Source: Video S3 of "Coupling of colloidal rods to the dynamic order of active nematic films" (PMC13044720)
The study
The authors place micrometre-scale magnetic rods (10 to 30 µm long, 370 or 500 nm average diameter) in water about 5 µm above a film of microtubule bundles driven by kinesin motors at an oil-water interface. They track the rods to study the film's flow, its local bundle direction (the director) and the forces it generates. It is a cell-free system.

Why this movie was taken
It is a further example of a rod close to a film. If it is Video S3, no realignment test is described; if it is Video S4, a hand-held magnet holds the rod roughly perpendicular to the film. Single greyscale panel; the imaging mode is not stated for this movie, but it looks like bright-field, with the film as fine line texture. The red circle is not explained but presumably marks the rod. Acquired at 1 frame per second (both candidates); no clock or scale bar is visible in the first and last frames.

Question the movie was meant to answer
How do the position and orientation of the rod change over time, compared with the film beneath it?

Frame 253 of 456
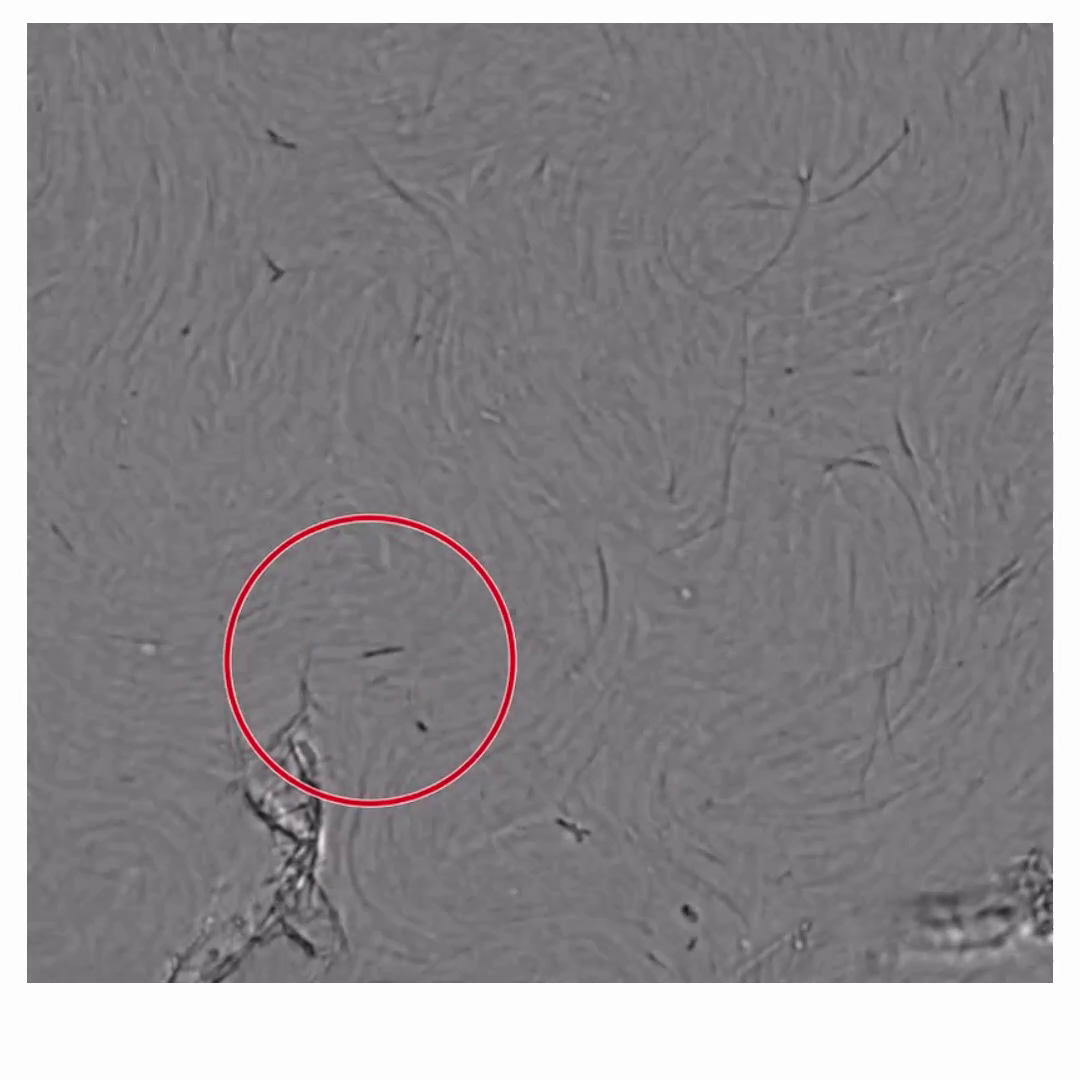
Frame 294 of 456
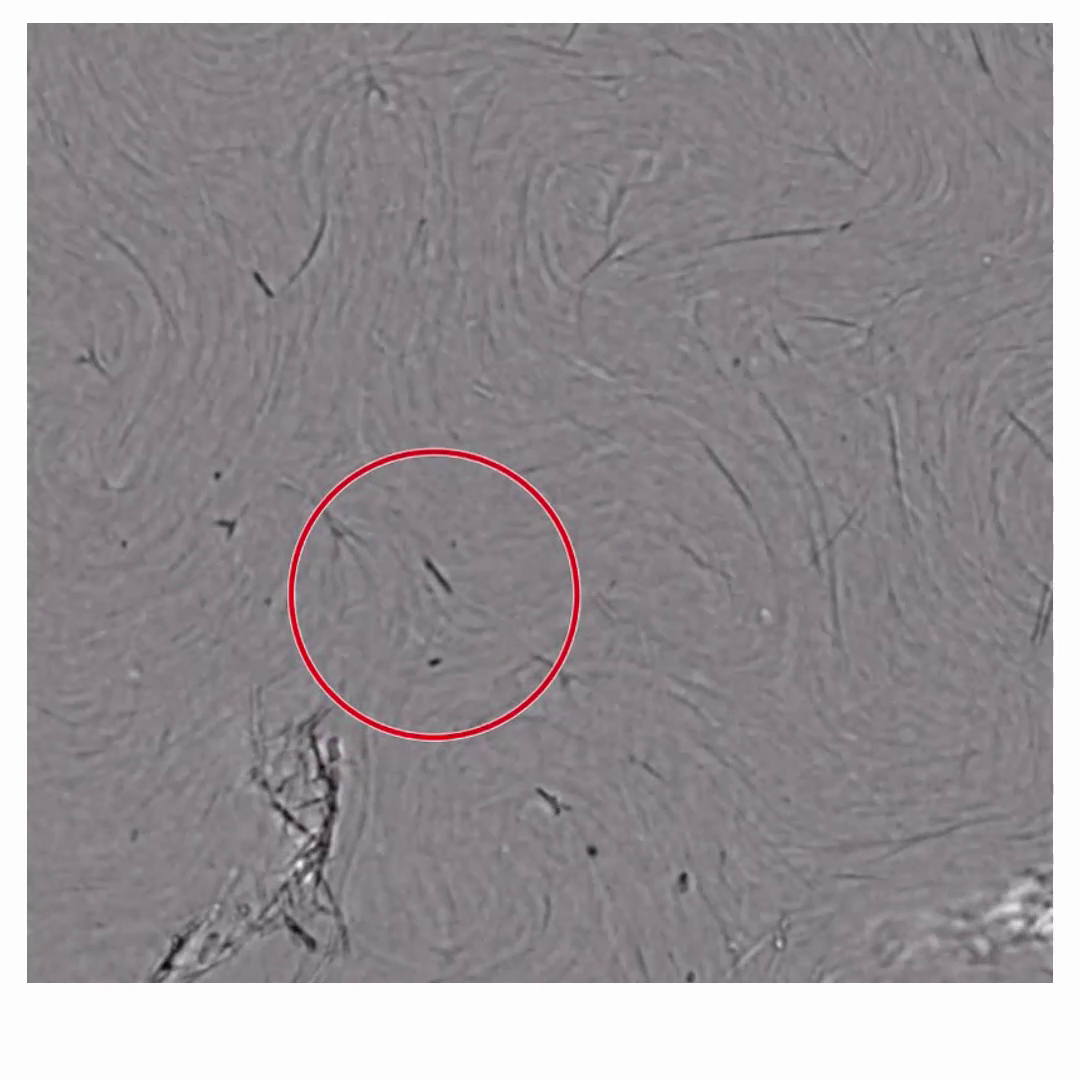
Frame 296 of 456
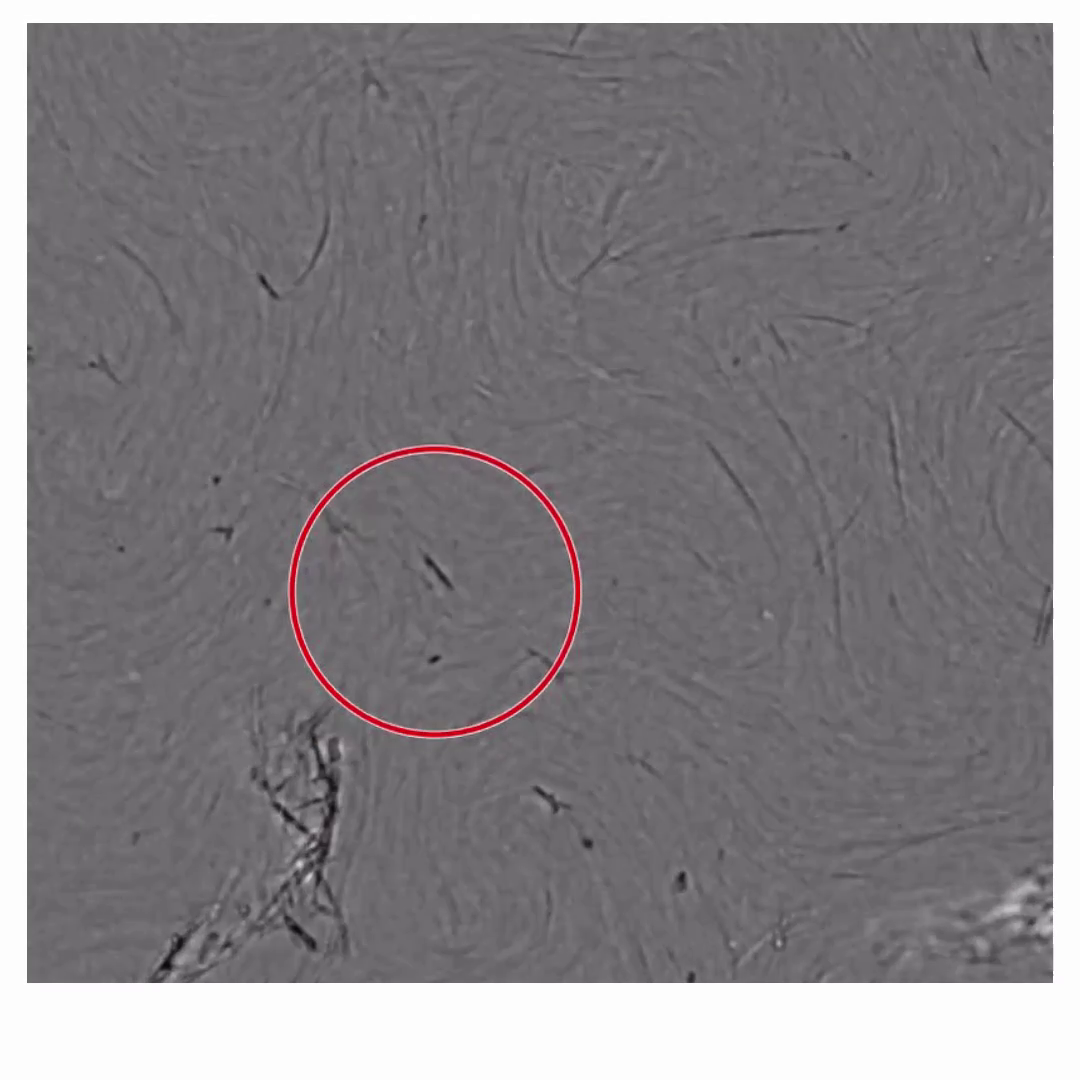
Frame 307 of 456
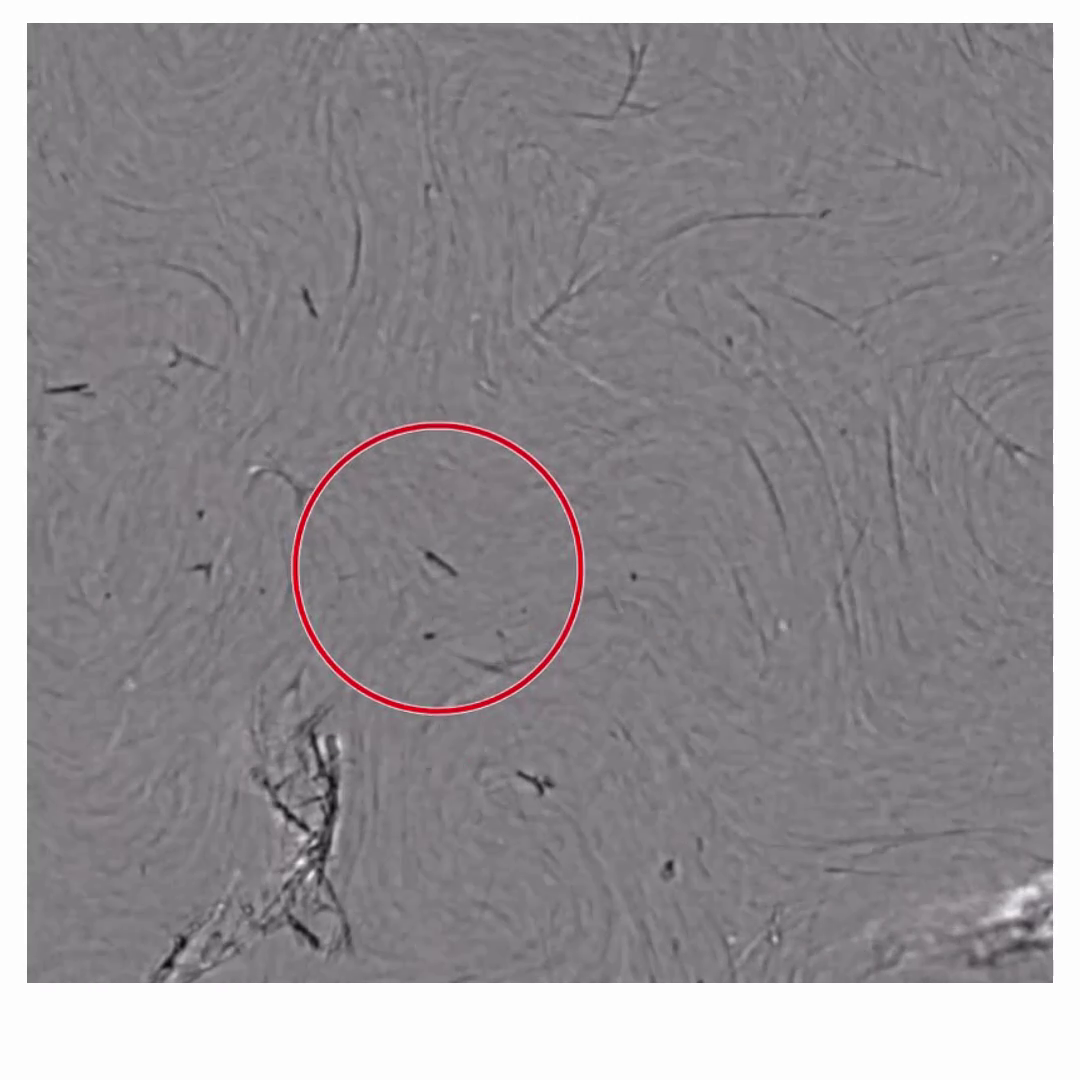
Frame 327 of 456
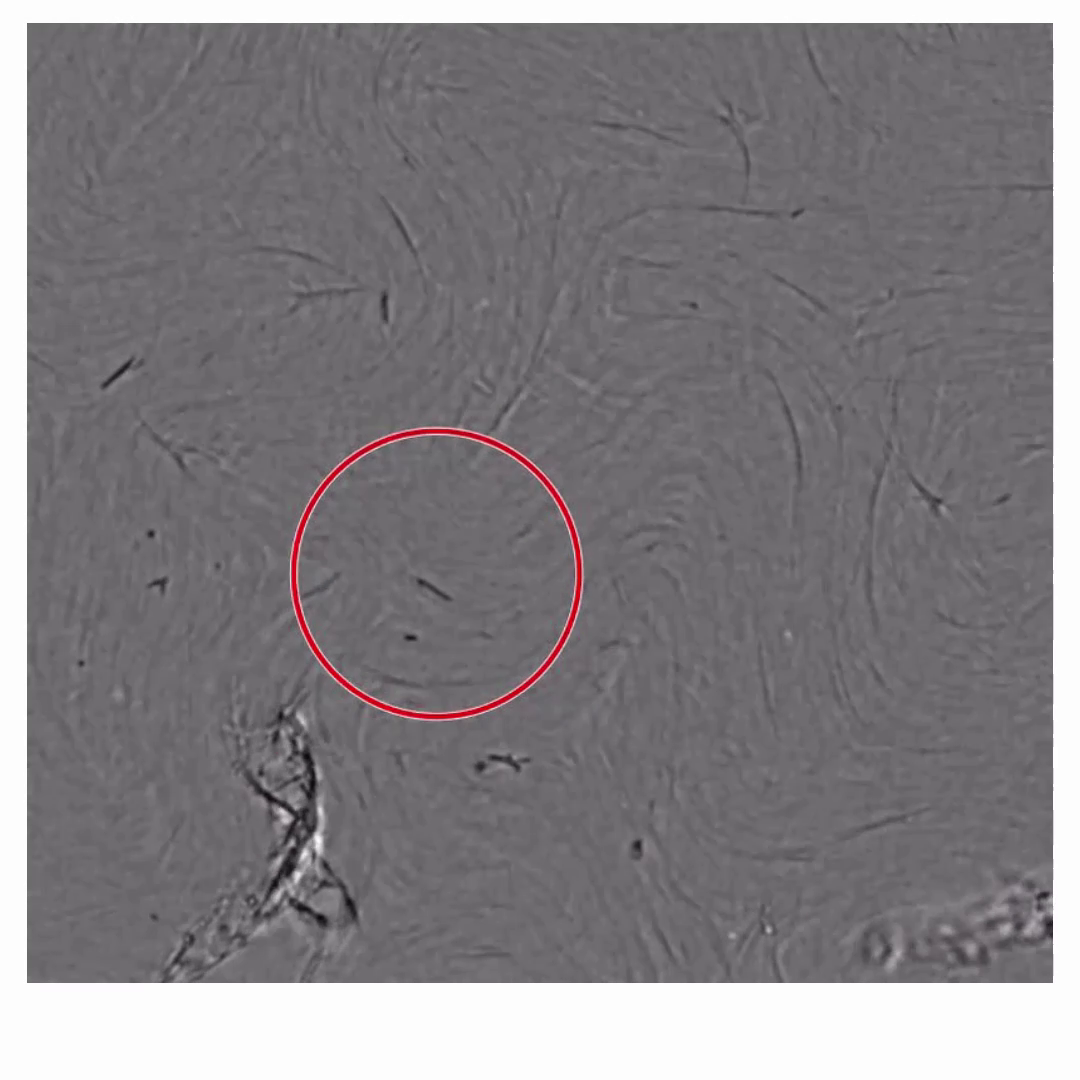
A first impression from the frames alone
The rod makes an out-and-back excursion, roughly undoing both its travel and its turn. Seen: the rod moves away from the mass, stops around frames 299-312 and returns, passing within about half a rod length of its frame-253 position by frame 364. Its axis goes from almost level to steep (clockwise) and back to almost level (counterclockwise), so both position and angle nearly close a loop. The short dark object also stops receding and turns back at about frames 307-312, so the local flow itself probably reversed. Established: active nematic flow is chaotic, and retracing is not expected from viscous flow unless the driving reverses. Inference: a passing vortex pair, a moving stagnation point, or elastic push and recoil from the partly anchored mass could do this. The notes treat it as separate clockwise and counterclockwise phases and miss the near-return.

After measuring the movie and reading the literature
Drifting rod loops back when film flow reverses
In one movie a tiny rod beside a self-driven film drifted about two rod lengths away and came back to within half a rod length, while the film flow around it reversed; its angle came back only roughly, and what reversed the flow was not tested.

The first reader saw one rod travel out from the dense branched mass, stop, and come back. That is real, for one event. After removing duplicate frames, the tracked rod leaves its frame-253 position, goes 107 px (2.3 rod lengths) away, turns at about frame 307, and passes 17 px (0.37 rod length) from its start at frame 360. The legs lie 9 px apart on average.

That position and turn are undone together holds only loosely. At matched positions the angle differs by 16 degrees on average and up to 28, with a change of sign, and the angle turns back at frame 294, before the position. The short dark object turns but does not retrace; its return leg is about 166 px to the left.

The inferred flow reversal is supported. Mean flow within 80 px points nearly the opposite way on the return (12 of 12 windows, cosine -0.86), less so at 80-160 px, and not on average beyond. The rod's own image was inside this measurement, so the agreement is partly circular, but the short object and two debris pieces also turn. Reversal was not confined to this patch: 34% of all windows reversed, against 14-31% in 15 comparison intervals. The most likely account is a rod carried passively while active flow rearranges. Defects and director were not tracked here, so a vortex or stagnation point is untested.

Push and recoil of the mass is less likely but not excluded. Its tip rests during frames 294-312, after the short object's x and the rod's angle had turned; yet the tip's furthest point, about frame 303, is no later than the rod's turn in position.

Near-returns are uncommon, not unique. Of virtual tracers travelling 100 px or more, 8 of 6,876 (51 of 11,431 with speeds doubled) came this close. Of 33 other tracked objects, 2 did, sharing one flow arc. In s003.avi, with no mass seen, the rod came back to about half a rod length in position, but its angle did not return. So the joint return was not repeated in the one movie where it could be tested.

The source paper does not discuss this event, but its Fig. 3 plots a rod whose rotation reverses and whose track doubles back, very probably the s003.avi rod. It explains rods as tracers of film flow and director and reports an oscillating director along the path. What is left is one more example of known behaviour, of low interest.

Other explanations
1. Elastic push and recoil from the partly anchored mass (about 12%). For: the mass tip moves right on the outbound leg (x about 280 to 316, frames 251-303) and left on the return (312 at frame 312, 194 at 373); its x maximum, about frame 303, is close to and not later than the rod's own turn in position at about 307, and the short object's y turn (317) comes after the tip starts left. Against: the tip is within a few px over frames 294-312, when the short object had already turned in x (291) and the rod angle had turned (294); a position near-return also occurs in s003.avi with no mass seen; near-returning virtual tracers are not enriched within 300 px of the mass (12% of 8 and 18% of 51, against 28% of all starts), although these are few and flow close to the mass is poorly resolved. No cross-correlation in time was computed; tip tracking is unreliable after about frame 375.
2. Artefact such as stage drift, splice or replay (about 2%). Against: mean flow cosine beyond 160 px is near zero or positive, and flanking objects follow different paths.
3. The film itself truly retraces (about 3%). Against: the short object, about 85 px from the rod at frame 251, returns along a far wider loop, and rod angles differ between legs.

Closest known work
PMC13044720 (opened; source paper, nearest): the same passive advection and alignment, and Fig. 3 plots a rod that doubles back while its rotation reverses. Left as new: only this one example, in which position nearly and angle roughly come back together.
PMC8791053 (opened, passages only): theory of flow vortices around defects in active nematic films; no tracer returns.
PMC5121334 (search result only, not opened): defects on active nematic shells follow closed, oscillating trajectories; confined and periodic, unlike this film.
PMC11066042 (search result only, not opened): simulated passive droplet in active turbulence; no out-and-back case seen in the part displayed.

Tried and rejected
Two attempts at measuring the mass failed because the frame border and then the red circle joined the segmented mass; only a check, with the circle masked, is used. The circle was rejected as rod position in the main movie because it lags. The virtual-tracer null is imperfect (smoothed field, slow by about half, fixed start times while the rod's event was chosen afterwards). Real debris: of 34 tracks moving over 80 px, 3 had a return ratio below 0.2, namely the rod itself and two debris pieces that share one flow arc, so 2 of 33 others and about one independent case; many tracks were too short to allow a return. The debris returns close a loop about 70 px wide, not a retrace. No significance is claimed for one event picked after the fact.

